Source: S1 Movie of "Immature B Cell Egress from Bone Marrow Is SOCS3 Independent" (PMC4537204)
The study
The authors delete the gene Socs3 (suppressor of cytokine signaling 3) only in B-lineage cells of mice, using Mb1-Cre, and examine developing B cells in the bone marrow, including their position, their response to the chemokine CXCL12 and their movement.

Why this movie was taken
It is the intravital two-photon part of the study, filmed in the skull (calvaria) bone marrow of living, anaesthetised mice. Left panel, labelled SOCS3: Socs3 fl/fl Mb1-Cre/+ Rag1-GFP/+ (Socs3 deleted in B-lineage cells). Right panel, labelled CTR: Socs3 +/+ Mb1-Cre/+ Rag1-GFP/+ control. Green is GFP from Rag1-GFP, marking developing B cells; red is tetramethylrhodamine-dextran (2,000 kDa) injected intravenously to show blood vessels. Each image comes from a z stack 39 µm thick (3 µm steps). The methods give one stack every 20 s for 30 min; the printed clock runs from 00:00.000 to about 00:30.163, apparently hours:minutes. Scale bar 50 µm.

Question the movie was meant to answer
How do the green cells move and what shapes do they take in the bone marrow in each panel, and do the two panels differ or not?

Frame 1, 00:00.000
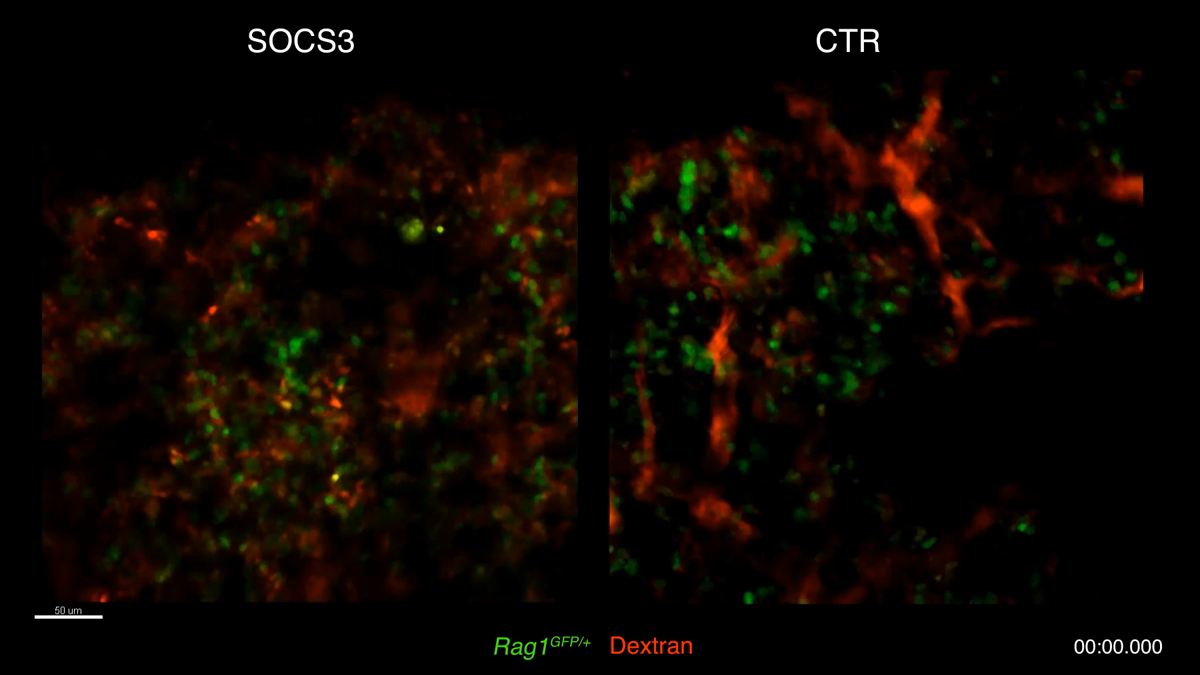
Developing B cells occupy skull marrow, a soft tissue threaded by thin-walled sinusoids, and Rag1-GFP reports those that have expressed the antigen-receptor recombination machinery, mainly the pro-B and pre-B stages. From other work, stromal cells around these vessels secrete CXCL12, which acts through CXCR4 to attract B-cell precursors and strengthen their integrin adhesion, holding them near survival signals such as IL-7. SOCS3 restrains cytokine signalling and has been linked to turnover of focal adhesion kinase, so losing it could alter how long precursors adhere, how they crawl or what shape they take.

In the control, the GFP cells are mostly compact and rounded, scattered or in small groups between vessels, some right against dextran-filled walls; one elongated bright body, some 35 µm long, is probably several touching cells. In the Socs3-deleted marrow, GFP cells are also abundant but dimmer and crowded into a central patch, with their outlines harder to separate. Dextran there is mottled rather than confined to clear channels, perhaps from small sinusoids, leakage or uptake by phagocytes, and spots carrying both signals may be autofluorescent or phagocytic cells. These are different animals and fields, so layout alone does not show a gene effect, and motility cannot yet be judged.

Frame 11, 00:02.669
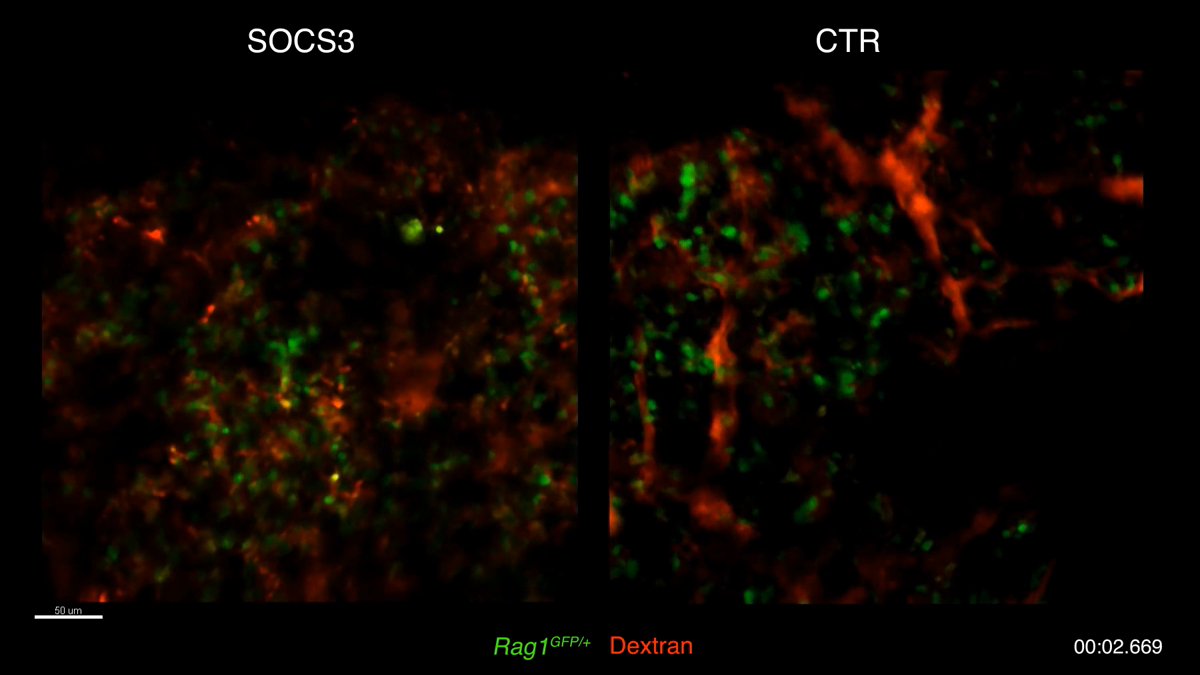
Over these roughly 2.7 minutes, most control B-cell precursors stay near where they began but are not inert. Several shift by about a cell diameter or less beside vessels that hold their place, so this is probably local crawling rather than drift of the whole marrow. The elongated GFP body keeps its bulky upper part while its lower part narrows into a bent tail, fitting either touching cells rearranging or one cell pulling in a trailing end. Near the right edge of the main cell group, a compact precursor brightens and then looks stretched or paired. Movement in depth could contribute, because the stack is viewed flattened.

In the Socs3-deleted marrow, the central group largely keeps its arrangement, with only small changes in dim, overlapping cells. Precursors in both animals are probably held by adhesion to stroma or neighbours, but this interval is too short, and the mutant cells too poorly separated, to establish a difference in motility.

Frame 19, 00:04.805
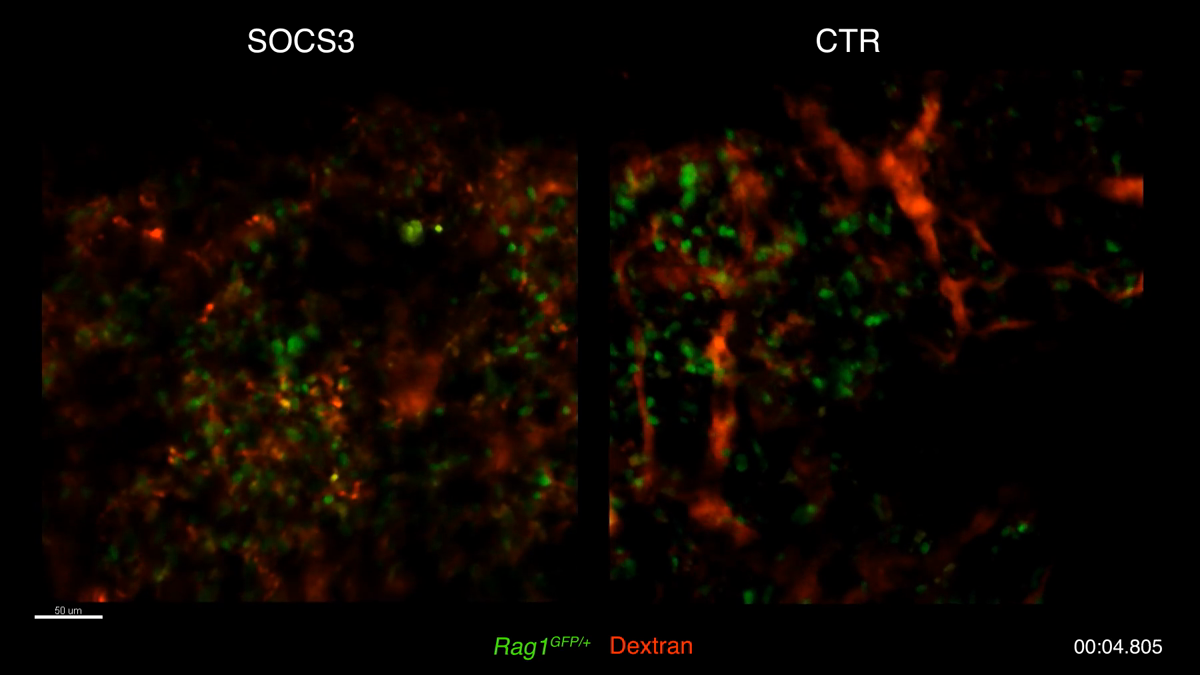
Most B-cell precursors are changing shape more than they are travelling, but one in the Socs3-deleted marrow is clearly migrating. Near the vessel-rich margin, an elongated GFP cell leaves its dimmer neighbour, rounds up and moves about 11 to 12 µm in two minutes along the border of a dextran-free space, some 5 µm/min. It passes structures that stay put, so this is crawling and not drift of the marrow.

In the control, the elongated GFP body loses its bent tail: the lower part draws up into a stubby, partly separate lobe beneath a bulky upper part. This favours touching cells rearranging, though one cell retracting its rear would look similar. The precursor at the right edge of the group goes from stretched to compact, then extends along a different axis, almost in place, probably by actin-driven probing while adhesion holds it. Dextran also sharpens in the arched sinusoid beside the group while GFP cells on its wall keep their outlines, so its plasma filling is probably changing.

In the mutant's brightest central cluster the downward stem fades while its neighbours keep their positions. Resident, reshaping cells thus dominate in both animals.

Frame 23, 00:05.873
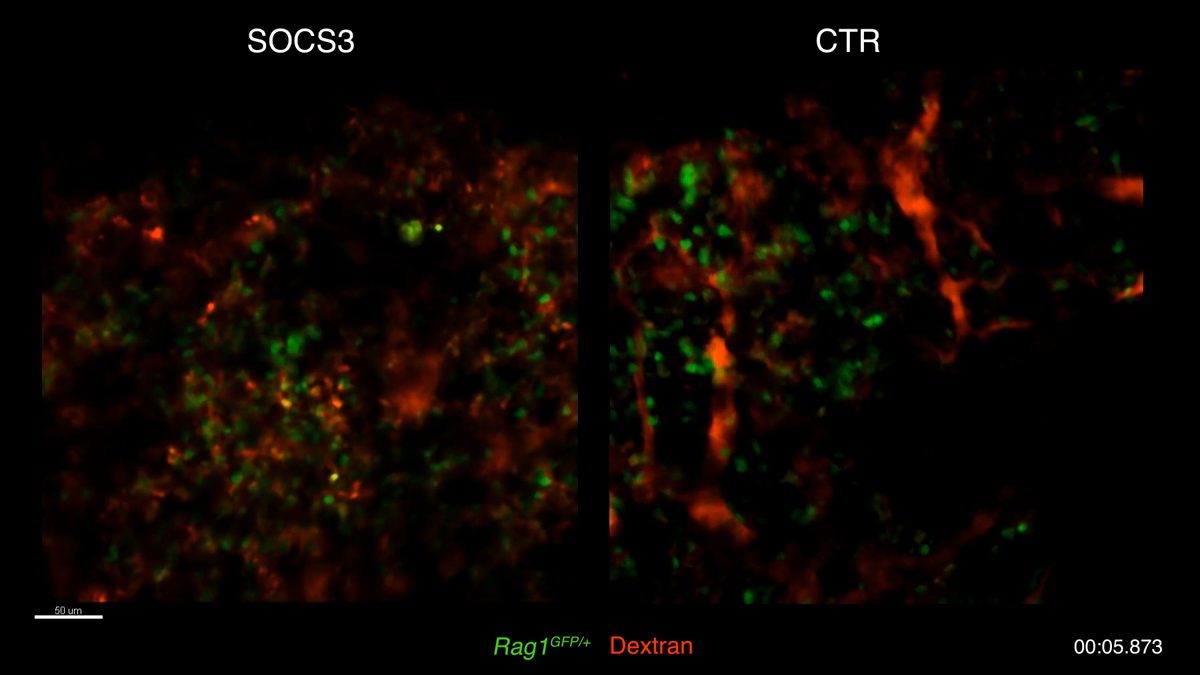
The clearest change in the control marrow is in how its sinusoids fill, while the B-cell precursors beside them largely stay put. In the vertical sinusoid, a dextran-free hole in the bright segment closes early. A thin dextran-filled neck then begins to bridge the gap to the junction above. Blood cells exclude dextran, so a cell or clump of cells in the lumen probably moved on and plasma refilled the space. Meanwhile the transverse sinusoid loses about half its dextran signal over the minute, and one arm of the forked vessel fades after it, in the last 20 to 30 s. GFP cells beside the fork keep their outlines as this happens, so blood rich in cells reaching these branches is likelier than the whole marrow slipping out of the imaged depth. Small tissue movement could add to it.

Control precursors against the vertical vessel hold their places as its filling changes, consistent with residence outside the lumen. The elongated GFP body stays two-lobed, and the precursor at the group's edge keeps its new axis. In the Socs3-deleted marrow, most crowded cells barely move, and the crawling cell near the vessel-rich margin advances only about 3 µm.

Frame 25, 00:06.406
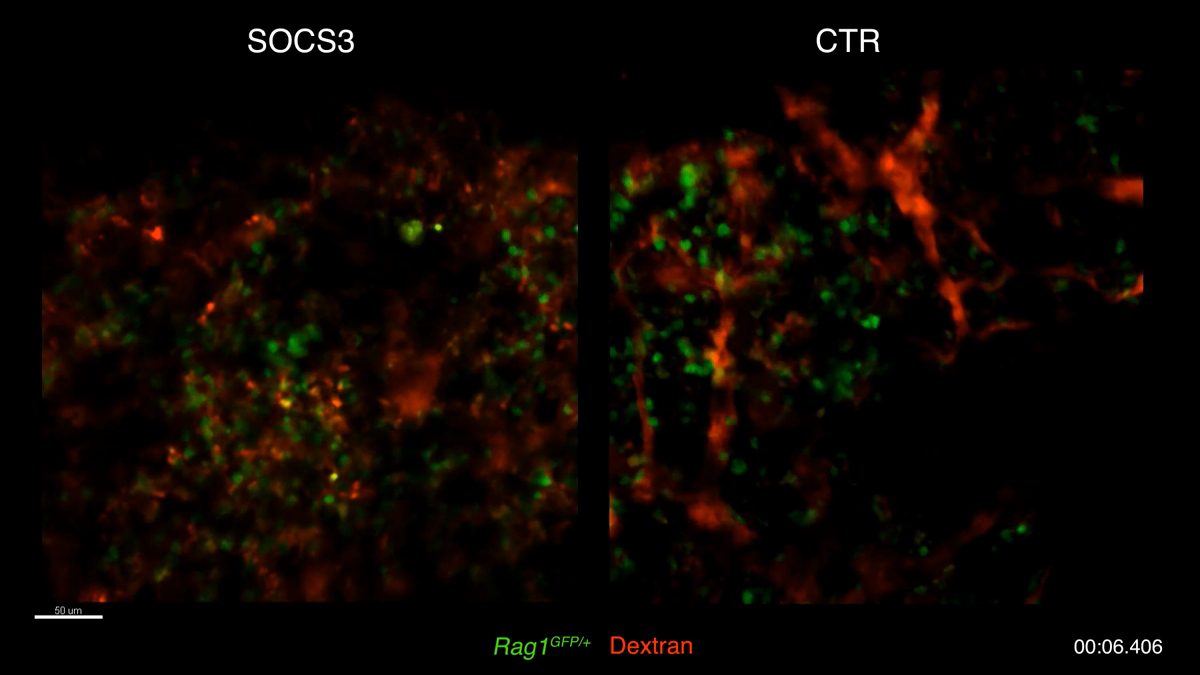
The control sinusoids change again while the B-cell precursors beside them stay in place. The faded arm of the forked vessel and the transverse sinusoid regain dextran together within about 20 s. The GFP cells beside the fork do not change with them, so plasma returning to connected branches explains this better than those vessels re-entering the imaged depth. The vertical sinusoid moves the other way: its swollen dextran-filled segment narrows and becomes notched, while a thin link above it broadens. Blood cells displacing plasma in the lumen could redistribute dextran this way. The marrow does shift sideways slightly, by less than a micrometre, so small outline changes count for little.

GFP cells against the vertical vessel keep their positions, again suggesting attachment outside the flow. The elongated body remains two-lobed, and the precursor at the group's edge goes from a smooth oval to a more compact, notched shape almost in place, probably by local protrusion or because it is two touching cells.

In the Socs3-deleted marrow, the central cluster and its neighbours hardly change, while the crawling cell near the vessel-rich margin moves on by about 3 µm. Half a minute reveals no clear difference in movement.

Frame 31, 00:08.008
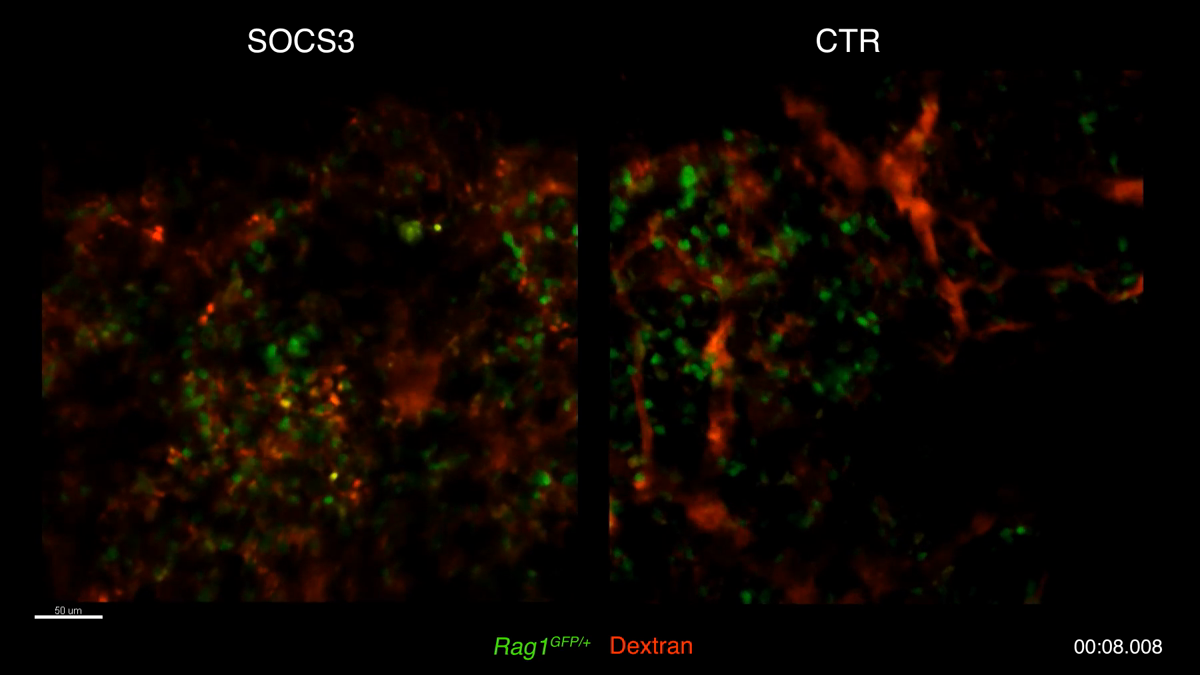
Several precursors that looked like single cells now show that they are more than one. At the edge of the control group, the notched GFP profile opens into separate bright units, one of them displaced below the others, so touching cells moving against each other explain its changing axis better than one cell probing. In the Socs3-deleted marrow, two rounded GFP cells at the vessel-rich margin close the gap between them and end joined as a streak about 25 µm long. The cell crawling through the same margin covers about 10 µm in 1.6 minutes and comes up against a bright dextran-containing spot, perhaps a phagocyte or small vessel. Migration and contact-making are therefore present without Socs3, while the mutant central cluster stays put.

Plasma filling keeps fluctuating in the control's vertical sinusoid as precursors around it hold their places. Dextran first widens into a nearly solid column, with the lower segment and the narrow vessel brightening in step, then within 20 to 30 s becomes narrow and notched again and ends as a wedge. A brief plasma-rich phase followed by blood cells passing or lodging would do this. The elongated control body remains two-lobed.

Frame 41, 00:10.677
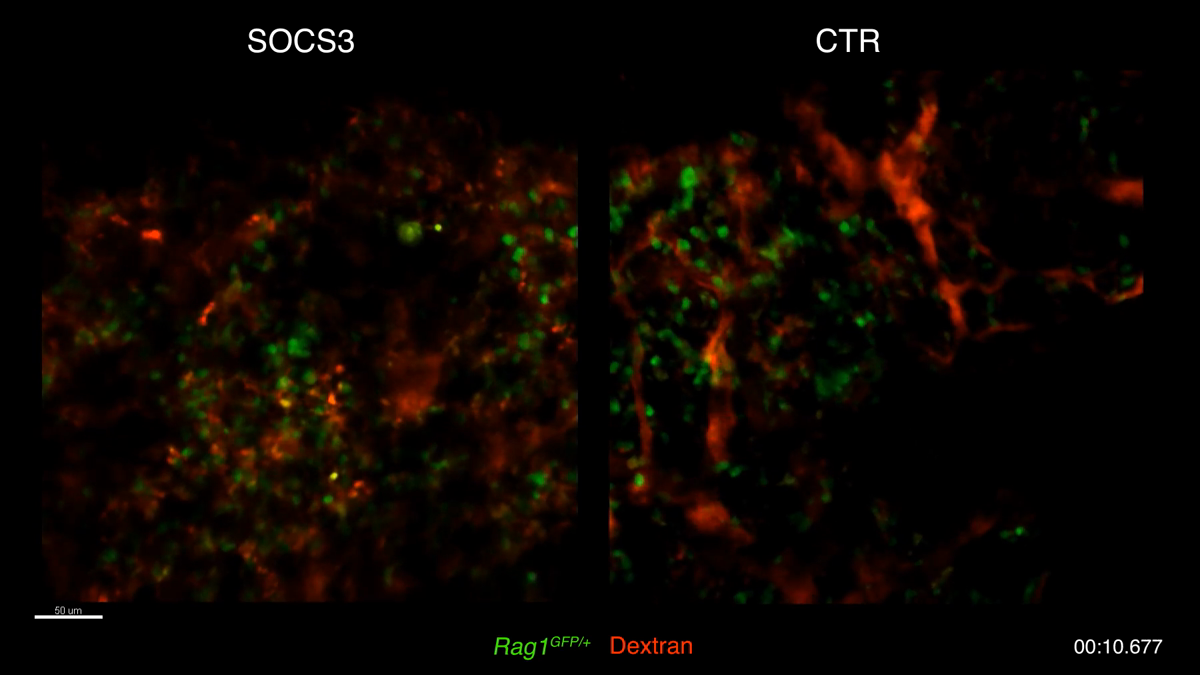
Control B-cell precursors form unusually long, thin shapes while most cells remain in their neighbourhoods. Beside the forked vessel, a GFP profile about 23 µm long stretches to nearly 30 µm by mid-interval, with a small knob at its far end. The knob then lies apart from the main body, which is back to about 20 µm. Either a second small cell has crawled off along the same path, or a thread too thin to see still joins them. Between the narrow vessel and the vertical sinusoid, two oval precursors link into a bent strand about 35 µm long, probably cells aligned on a stromal process. At the group's edge, one of the separated units moves off below its partners and dims. The large GFP body's lower part draws out again while its upper part stays put.

In the Socs3-deleted marrow, the streak at the vessel-rich margin separates into rounded GFP cells lying near one another, which confirms that it was cells in contact. The crawling cell there rounds the bright dextran spot and fades, probably by leaving the imaged depth. The central cluster stays in place. Reshaping and short-range movement occur with or without Socs3, and no convincing difference has appeared.

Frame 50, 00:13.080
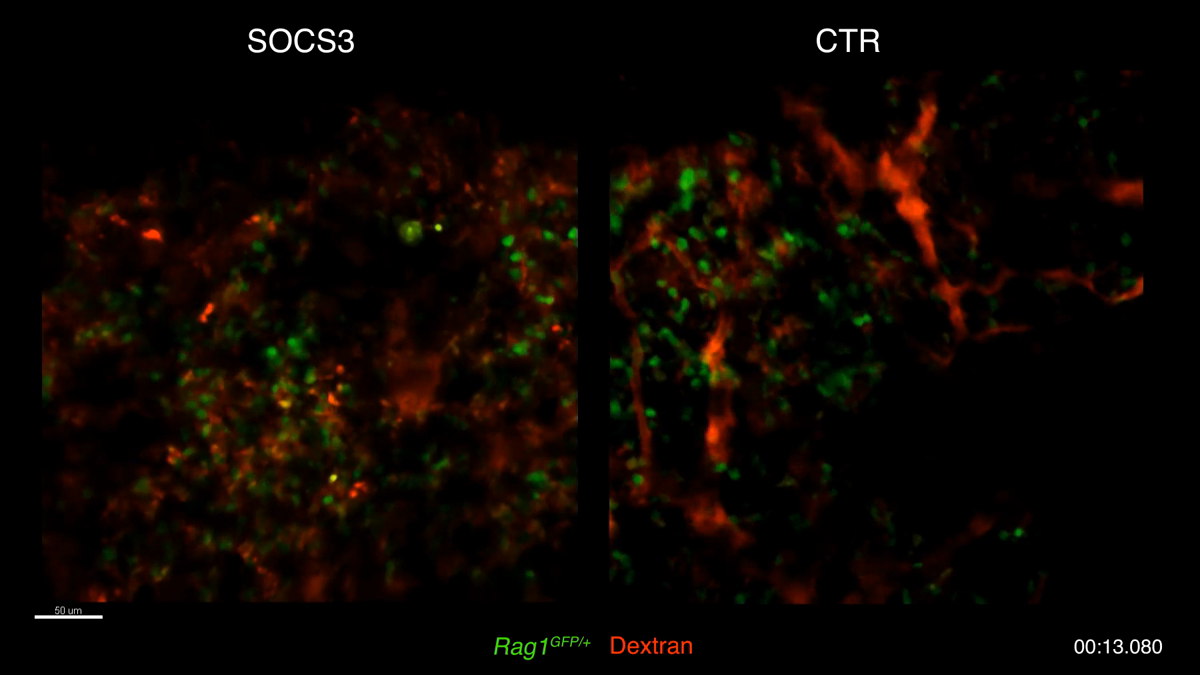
B-cell precursors remain mostly resident in both animals, with the clearest reshaping again in the control. Beside the forked vessel, the small GFP knob moves a further 5 to 6 µm away, then lies next to a second faint spot, while the parent body keeps a thin, tapering end pointing toward it. This fits a second cell leaving along the same stromal path, although a very thin connecting thread cannot be excluded. The bent strand between the narrow vessel and the vertical sinusoid persists, but its upper part, about 19 µm long, becomes more distinct from the dim part reaching the vessel wall, so it is probably several cells in a line. The large two-lobed body keeps its upper part in place and its lower lobe drawn out into a bent tail, and a faint GFP profile appears against its upper part near the end.

In the control's vertical sinusoid, a dim stretch persists between the upper and lower dextran-filled segments, whose filling fluctuates; blood cells lodged there probably displace plasma. Precursors next to it do not move off.

In the Socs3-deleted marrow, the central cluster rearranges slightly and the rounded cells at the vessel-rich margin shift by less than a cell diameter. No genotype difference is evident over these 2.4 minutes.

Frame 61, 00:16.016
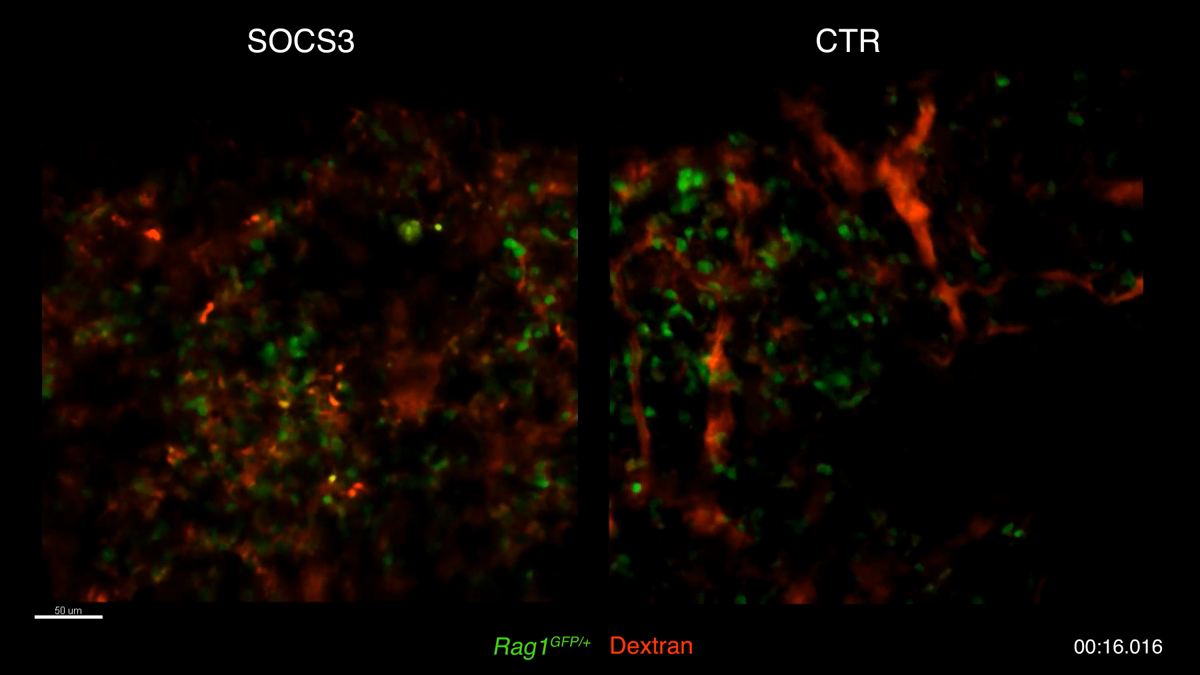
Control B-cell precursors keep remodelling their contacts, mostly without leaving their neighbourhoods. A second rounded GFP unit brightens against the upper part of the large body until it nearly matches its partner, while the lower lobe draws in its tail and remains as a dimmer piece below. The clump therefore gains a visible cell, which probably rises into better view or moves in, and this strengthens the reading of several touching cells. Between the narrow left vessel and the vertical sinusoid, the bent strand breaks up: its upper cell shortens from about 19 to 14 µm into a bright oval. Just above it, another precursor bends from a rod into an arc, probably by extending along stroma, though aligned cells would look similar. At the lower edge of the main group, a hazy GFP patch gains a curved, rod-like profile along its margin. A precursor at the base of the narrow vessel brightens and rounds up nearly in place.

In the Socs3-deleted marrow, the two rounded cells at the vessel-rich margin meet again as a short streak, while the central cluster stays put. Shape change looks livelier in the control, but its cells are also better resolved, so this does not establish a genotype effect.

